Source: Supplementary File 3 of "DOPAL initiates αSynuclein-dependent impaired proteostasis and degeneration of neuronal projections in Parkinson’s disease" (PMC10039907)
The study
The authors test what DOPAL, a reactive aldehyde made from dopamine, does to the protein αSynuclein in cultured neurons and in animal models.

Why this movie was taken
It belongs to a pulse-chase experiment in primary rat cortical neurons carrying αSyn-TimeSTAMP-YFP-miniSOG. A 4 h pulse of 1 µM BILN-2061 makes newly produced αSynuclein fluorescent (green, YFP); the drug is then washed out and live confocal imaging starts. Files 2 and 3 are cited together for untreated and 100 µM DOPAL-treated neurons; from that order this is probably the DOPAL-treated one, but no label confirms it. Single panel. The paper measures cell bodies and small peripheral puncta, which it treats as synaptic terminals. Z-stacks were taken every 30 min for 18 h according to the methods; the printed clock runs from 0 to about 1 day, so the two disagree. The colour bar marked "Time" is a software overlay. No scale bar is visible.

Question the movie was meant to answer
How does the labelled αSynuclein signal in cell bodies and peripheral puncta change over time under this condition?

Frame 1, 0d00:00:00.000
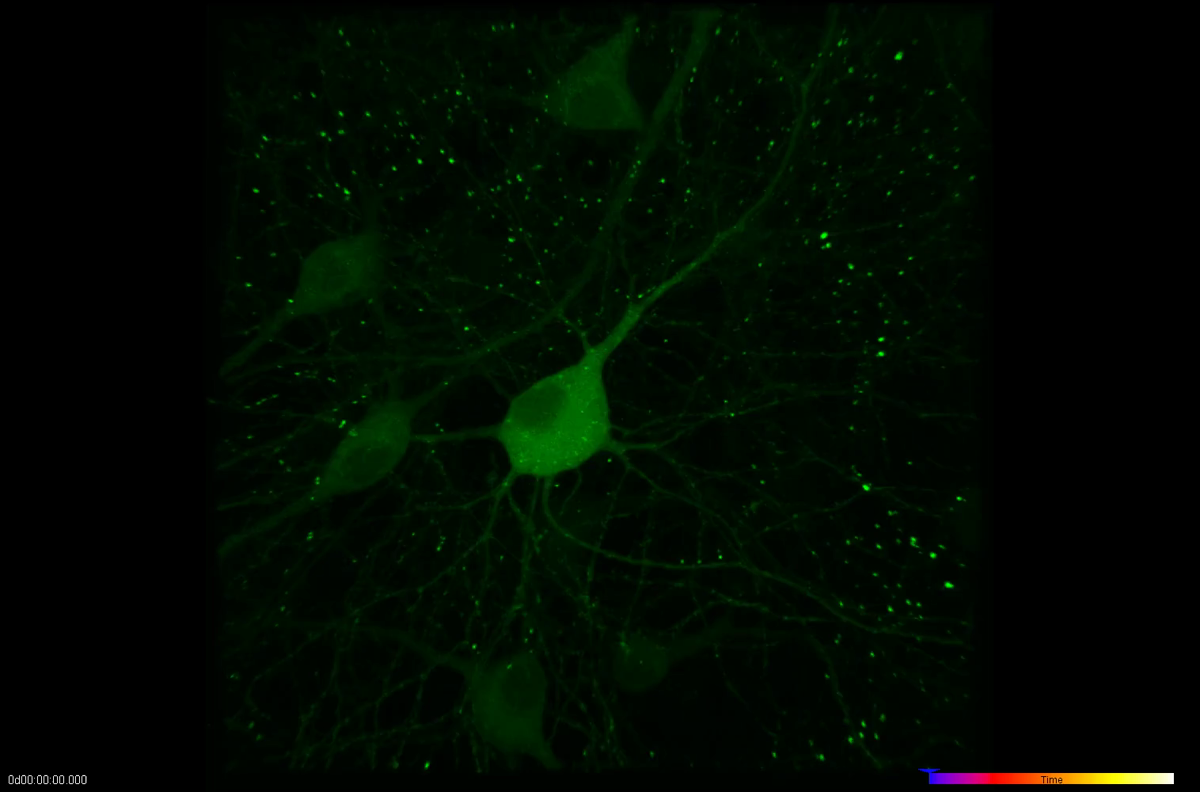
These are cultured cortical neurons that make αSynuclein in the cell body and normally send it down the axon, where it gathers on synaptic vesicles in presynaptic terminals. The TimeSTAMP tag carries a viral protease that cuts itself and prevents YFP from forming. BILN-2061 blocked that protease for 4 h, so the copies made during the pulse became fluorescent, and copies made after washout should stay dark. From here on, YFP follows one cohort of αSynuclein, which can leave the soma, build up in terminals or be degraded. DOPAL, if present here, reacts with αSynuclein's lysines and could disturb any of these steps.

At the start of the chase the cohort is already in both compartments. One neuron holds far more than its neighbours, probably because it expresses more of the construct; its cytoplasm and thick main dendrite are filled, while its nucleus is dimmer. About five other somata are faint. Bright puncta are scattered through the surrounding neurites, so labelled protein has already reached sites that are probably terminals, many perhaps on axons of cells outside the field. The specks over the bright soma could be vesicular αSynuclein inside it or boutons contacting its surface; this single frame cannot separate them.

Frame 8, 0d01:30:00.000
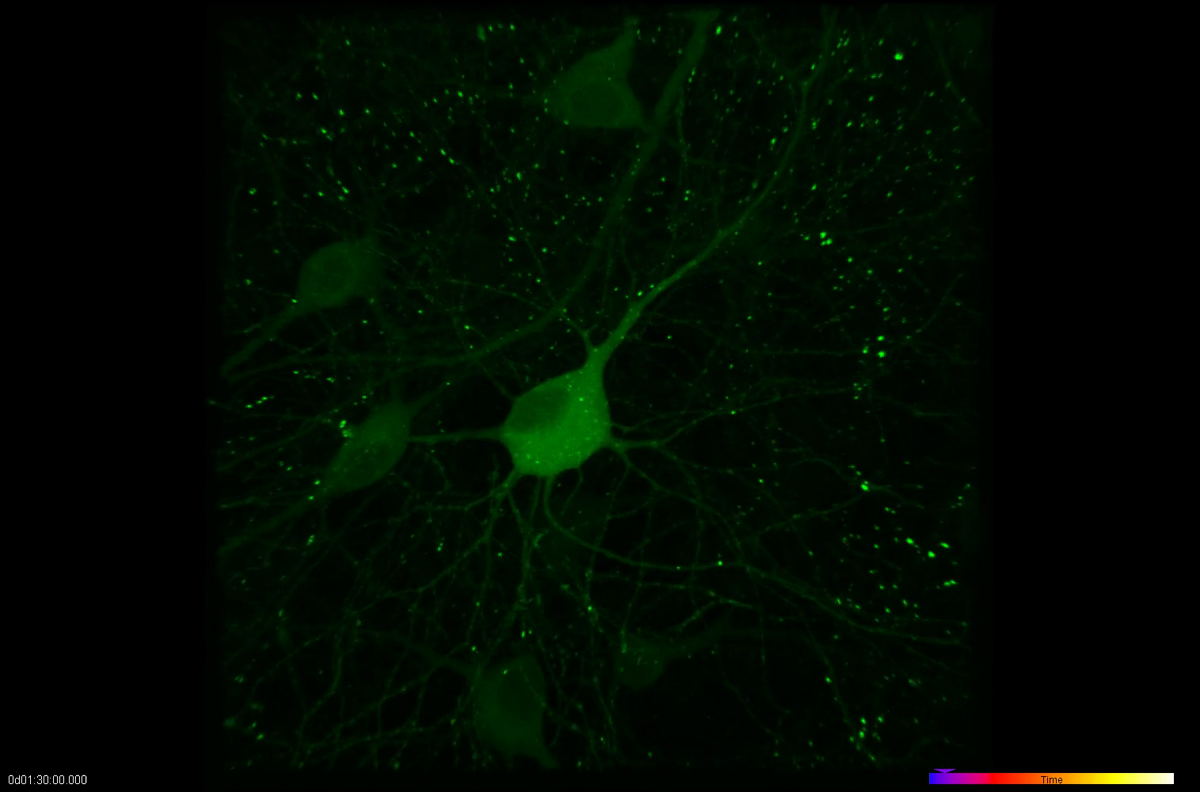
The labelled αSynuclein is still held in the cell bodies while the peripheral pool gains slightly. The strongly expressing soma brightens by about a tenth at 0.5 h and is back near its starting level by 1.5 h, so export and degradation have not yet visibly drained the cohort. Late-pulse copies whose YFP is still maturing, or a trace of remaining inhibitor, could offset an early loss.

Among the fine neurites, about a tenth more puncta are visible, mainly in the upper right-hand neuropil and along the right-hand neurites, and a small cluster beside the left-hand soma grows brighter. Axonal delivery followed by capture on synaptic vesicles would explain this, but YFP maturation in place or a small focus shift could also add faint puncta. Many of the brightest puncta stay put, as expected of anchored boutons, although static aggregates would look the same. Some specks over the bright soma change position, so at least some may be mobile organelles. The neurons keep their processes, with no sign of toxicity yet.

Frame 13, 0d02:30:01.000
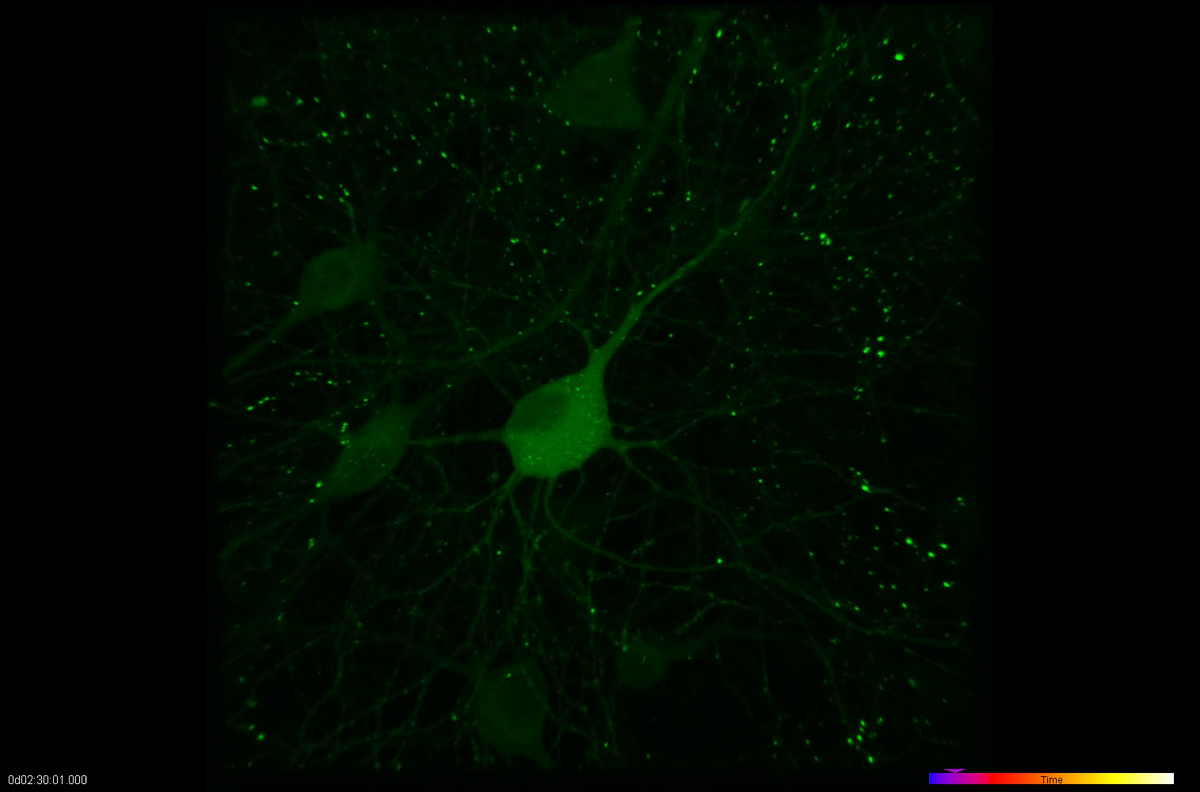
The cell bodies now begin to lose labelled αSynuclein, while much of the punctate pool in the upper and right-hand neuropil is retained. The strongly expressing soma dims by about a sixth within this hour, and several faint somata and the thick dendrites dim too. Export into axons, degradation of the soluble pool, or both would do this once few new fluorescent copies are forming. Photobleaching or a small focus change could also contribute, especially as fine neurites and puncta below the bright soma fade as well.

Nine in ten puncta sites still carry signal, consistent with αSynuclein held on vesicle clusters in boutons, but the early gain in puncta reverses and their summed signal returns to about its starting level. Specks over the bright soma rearrange again, so some are probably mobile organelles rather than fixed contacts.

Two soft-edged structures appear by 2 h and persist: a compact body at the upper-left edge of the neuropil, and a streak on a process above the upper-left soma. They could be axonal swellings, growth cones or cell fragments. The neurons remain intact.

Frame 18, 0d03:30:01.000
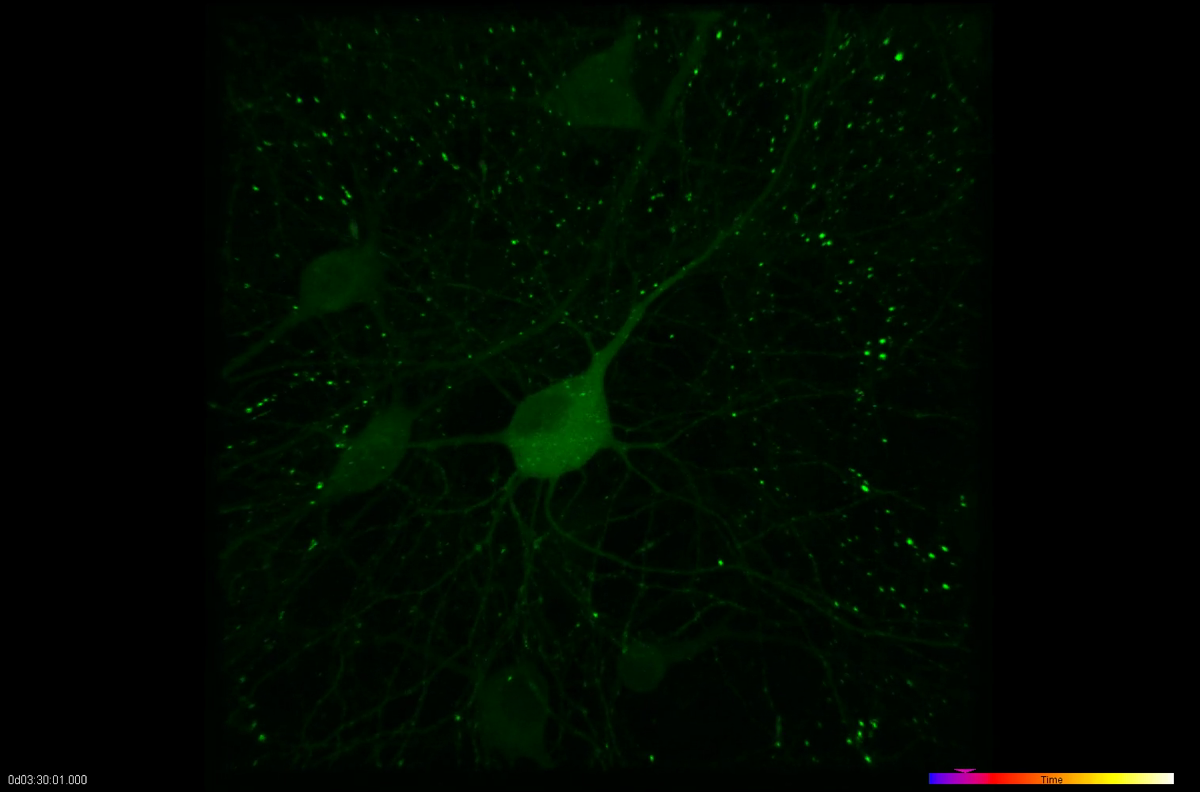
The cell bodies keep losing labelled αSynuclein at a steady pace, while the terminal-like pool falls less. By 3.5 h the strongly expressing soma has lost about a quarter of its starting signal, with the nucleus still darker than the cytoplasm. The brightest puncta along the right-hand neurites and beside the left-hand somata hold their positions and most of their signal. That fits a soluble somatic pool being exported or degraded, while vesicle-bound protein is retained or replenished at boutons. Bleaching could account for part of the fading, but it would be expected to dim static puncta as well.

The soft-edged body at the upper-left edge of the neuropil has collapsed to a faint trace by 3 h. The streak above the upper-left soma, which was present alongside it, condenses into an elongated body by 3 h and lies closer to the soma by 3.5 h. The two are therefore separate objects, and the second probably moves along its process, as a growth cone or a travelling axonal swelling would. The somata and main dendrites remain intact.

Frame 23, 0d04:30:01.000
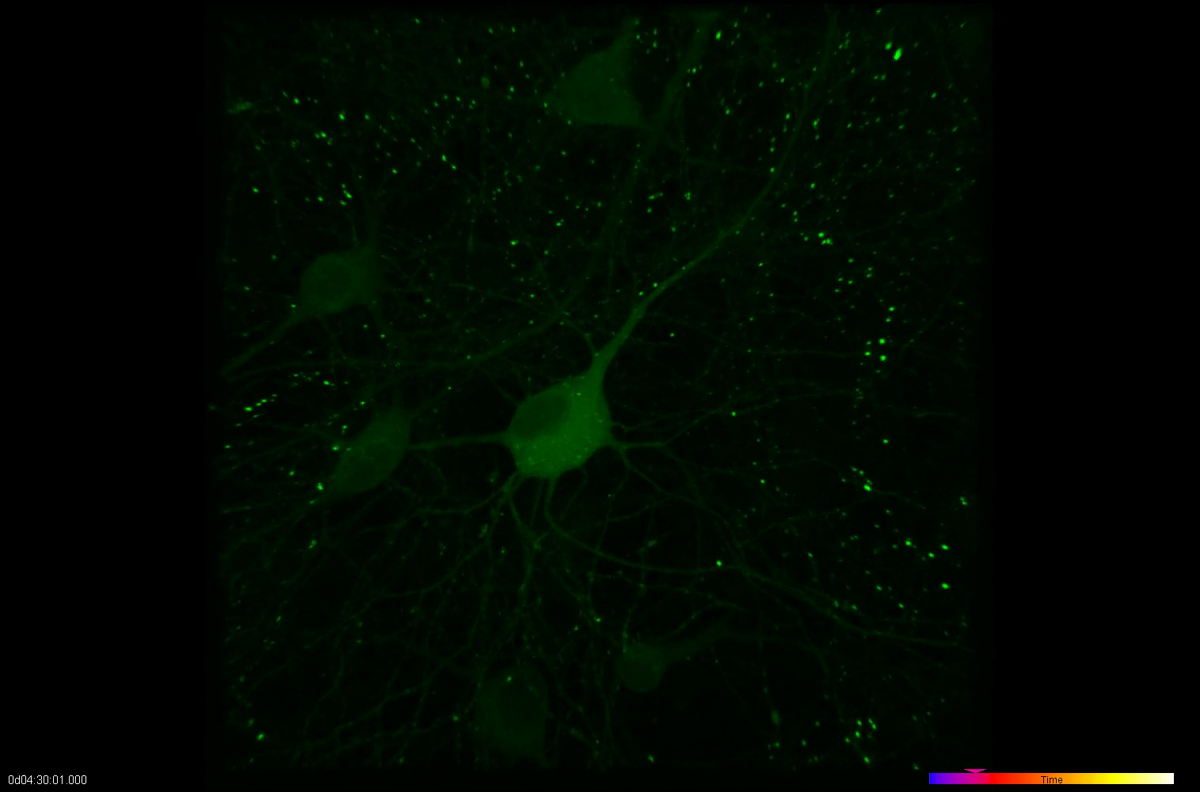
The labelled αSynuclein cohort continues its decline in the cell bodies, with no sudden release or collapse. The strongly expressing soma loses about another tenth and now holds roughly two thirds of its starting signal. αSynuclein is generally described as long-lived (PMC12346604), so loss of a third within hours suggests that export and redistribution contribute as well as turnover, though bleaching remains possible.

The terminal-like pool is steadier, but not uniform. Many puncta along the right-hand neurites and in the upper neuropil keep their places, whereas some beside the lower-left soma weaken. In mouse cortex, αSynuclein in ordinary terminals exchanges within minutes while much of it in the brightest terminals is immobile (PMC2868057), so one bouton could lose label with the axonal pool while its neighbours hold theirs; small focus changes could mimic this.

The elongated body above the upper-left soma fades by 4 h and is nearly gone by 4.5 h. At 4.5 h a soft-edged body re-forms at the upper-left edge, about where one stood at 2–2.5 h, and another appears higher in the upper neuropil. Swelling that recurs at one site favours transient axonal structures over stable aggregates. The main processes remain intact.

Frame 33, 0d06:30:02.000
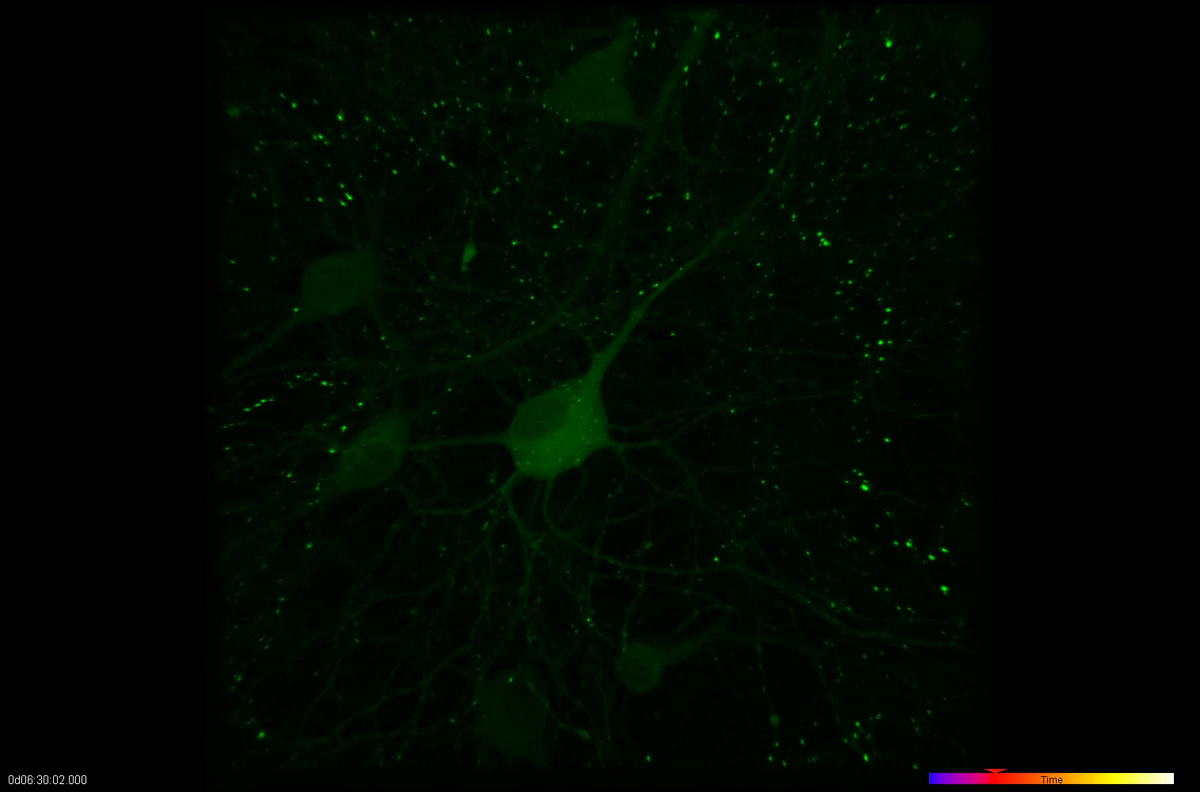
The cell bodies approach the end of their early loss of labelled αSynuclein. The strongly expressing soma dims by about an eighth, almost all of it before 6 h, and then levels off near 60% of its starting signal. A fast-leaving soluble fraction followed by a slower one would fit, and bleaching alone should not stop so abruptly. The terminal-like pool keeps its places better than its brightness: nine in ten sites persist, but bead-like rows beside the left-hand somata and many lower right-hand puncta dim by roughly a sixth to a fifth. A bright pair at the upper right weakens more, so retention varies between boutons.

A soft-edged, labelled body is now clearer. It sits in the neuropil to the upper right of the upper-left soma from 5 to 6 h, then by 6.5 h lies a little over half a soma width deeper in the culture's central neuropil, elongated and with a thin trailing strand. Pausing and then advancing suggests a growth cone carrying soluble αSynuclein, though a travelling axonal swelling remains possible; a static aggregate is unlikely. Main processes stay intact.

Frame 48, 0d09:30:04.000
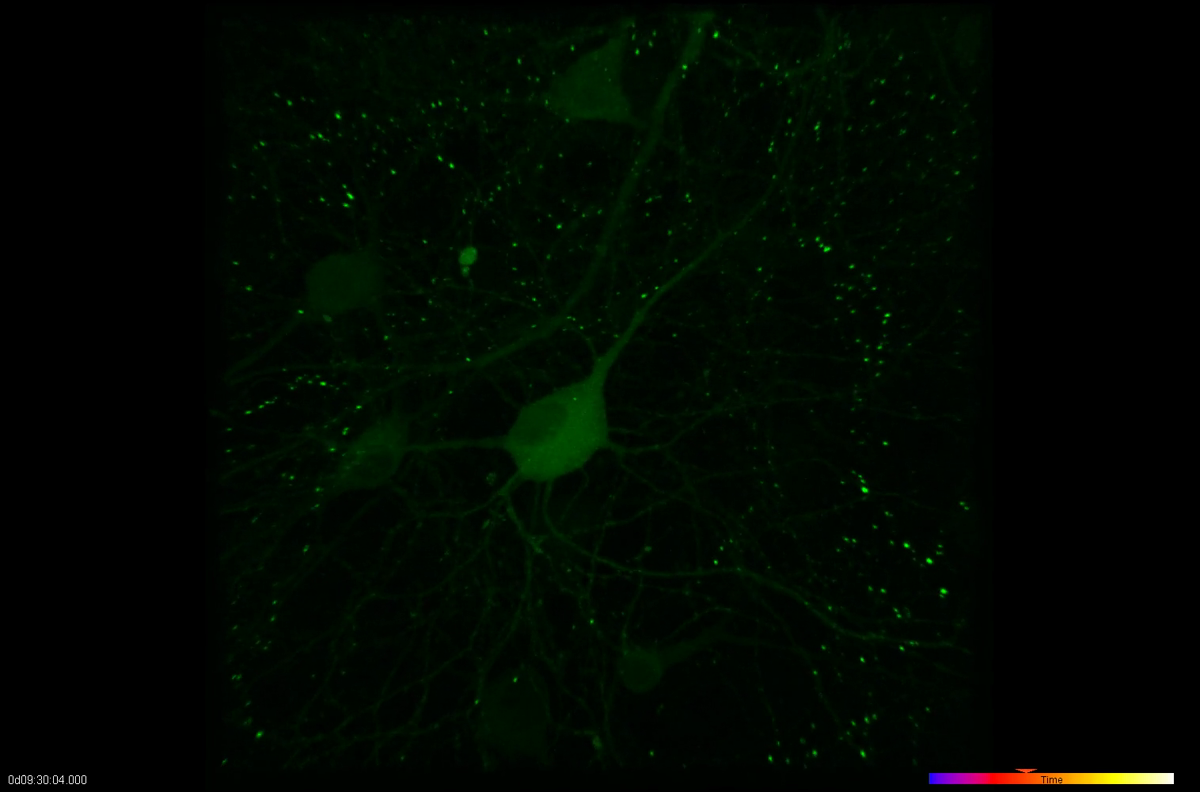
The labelled cohort has stopped draining from the cell body: the strongly expressing soma is as bright at 9.5 h as at 6.5 h, near 60% of its start. Either the remaining soluble αSynuclein is long-lived, or a little new fluorescent protein balances the loss. The bottom soma and fine neurites below the bright soma fade, while the thick dendrite running from the top toward the left-hand somata becomes clearer. These opposite changes suggest a shift in focal depth, which could also explain why the specks over the bright soma disappear. Puncta beside the left-hand somata and along the right-hand neurites mostly keep their places, and about as much punctate signal appears elsewhere as is lost, so the terminal-like pool is in balance rather than fixed.

The soft-edged body has stopped advancing. It rounds up, nearly doubles in area by 9.5 h and brightens, then stays put with small beads beneath it. A stalled growth cone or axonal swelling accumulating soluble αSynuclein would fit, which weakens the earlier idea of sustained advance. Whether DOPAL contributes cannot be judged from one body, and the main processes remain intact.

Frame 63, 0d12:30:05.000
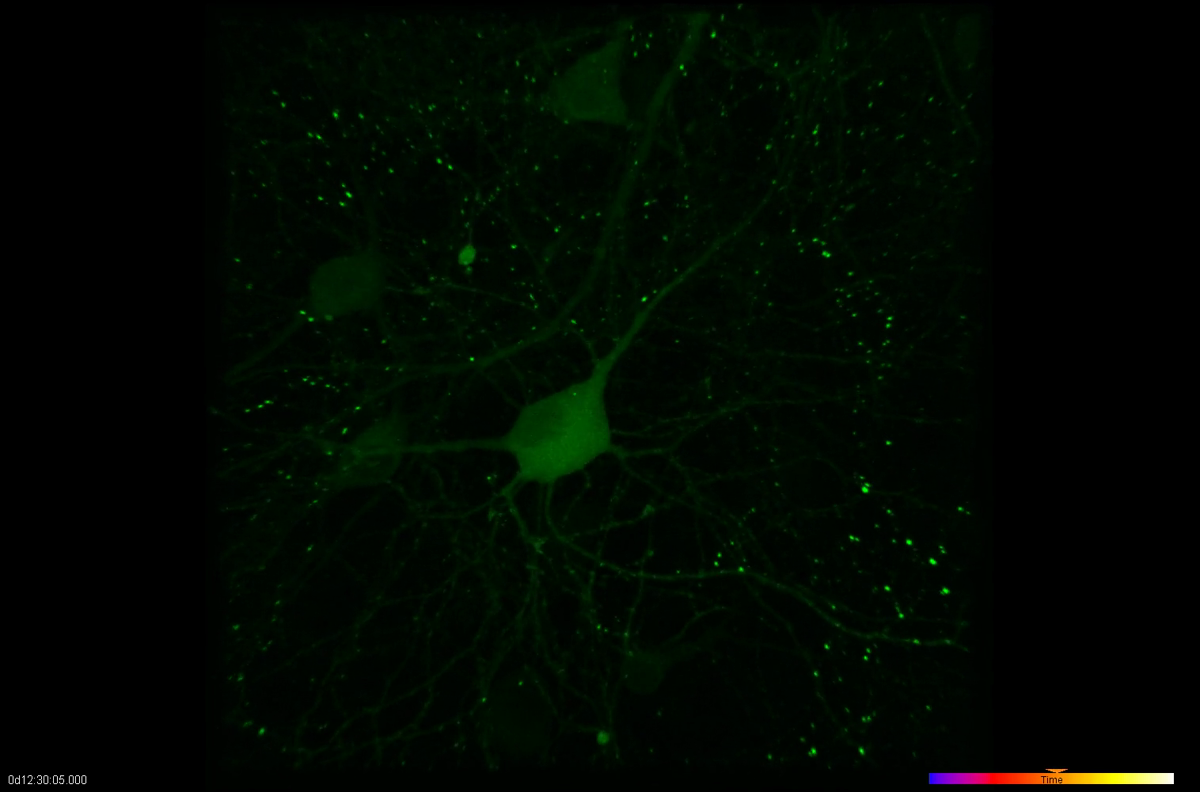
The strongly expressing neuron regains labelled αSynuclein signal instead of losing more: its soma is nearly a fifth brighter at 12.5 h than at 9.5 h. Old copies cannot regain fluorescence, so the rise may be new fluorescent αSynuclein that escapes the tag's protease, label returning from neurites, or a deeper part of the soma entering the imaged volume. Its nucleus stands out less from the cytoplasm; soluble αSynuclein may be entering it, but nearby fine neurites sharpen while the bottom soma fades further, so a focal shift is a strong alternative for both changes. Because bleaching can only remove signal, it does not dominate this interval.

The terminal-like pool holds at the lower right, where puncta keep their places and are as bright or brighter, consistent with continued capture at boutons. Upper right-hand puncta weaken.

The stalled soft-edged body stays put for all 3 h, is largest at about 11 h, then shrinks slightly while its lower bead dwindles and a thin beaded strand runs away from its top. That favours a swelling or stalled tip on an axon. A second rounded body brightens near the bottom neurites, so local swellings may be recurring, but the main processes remain intact.

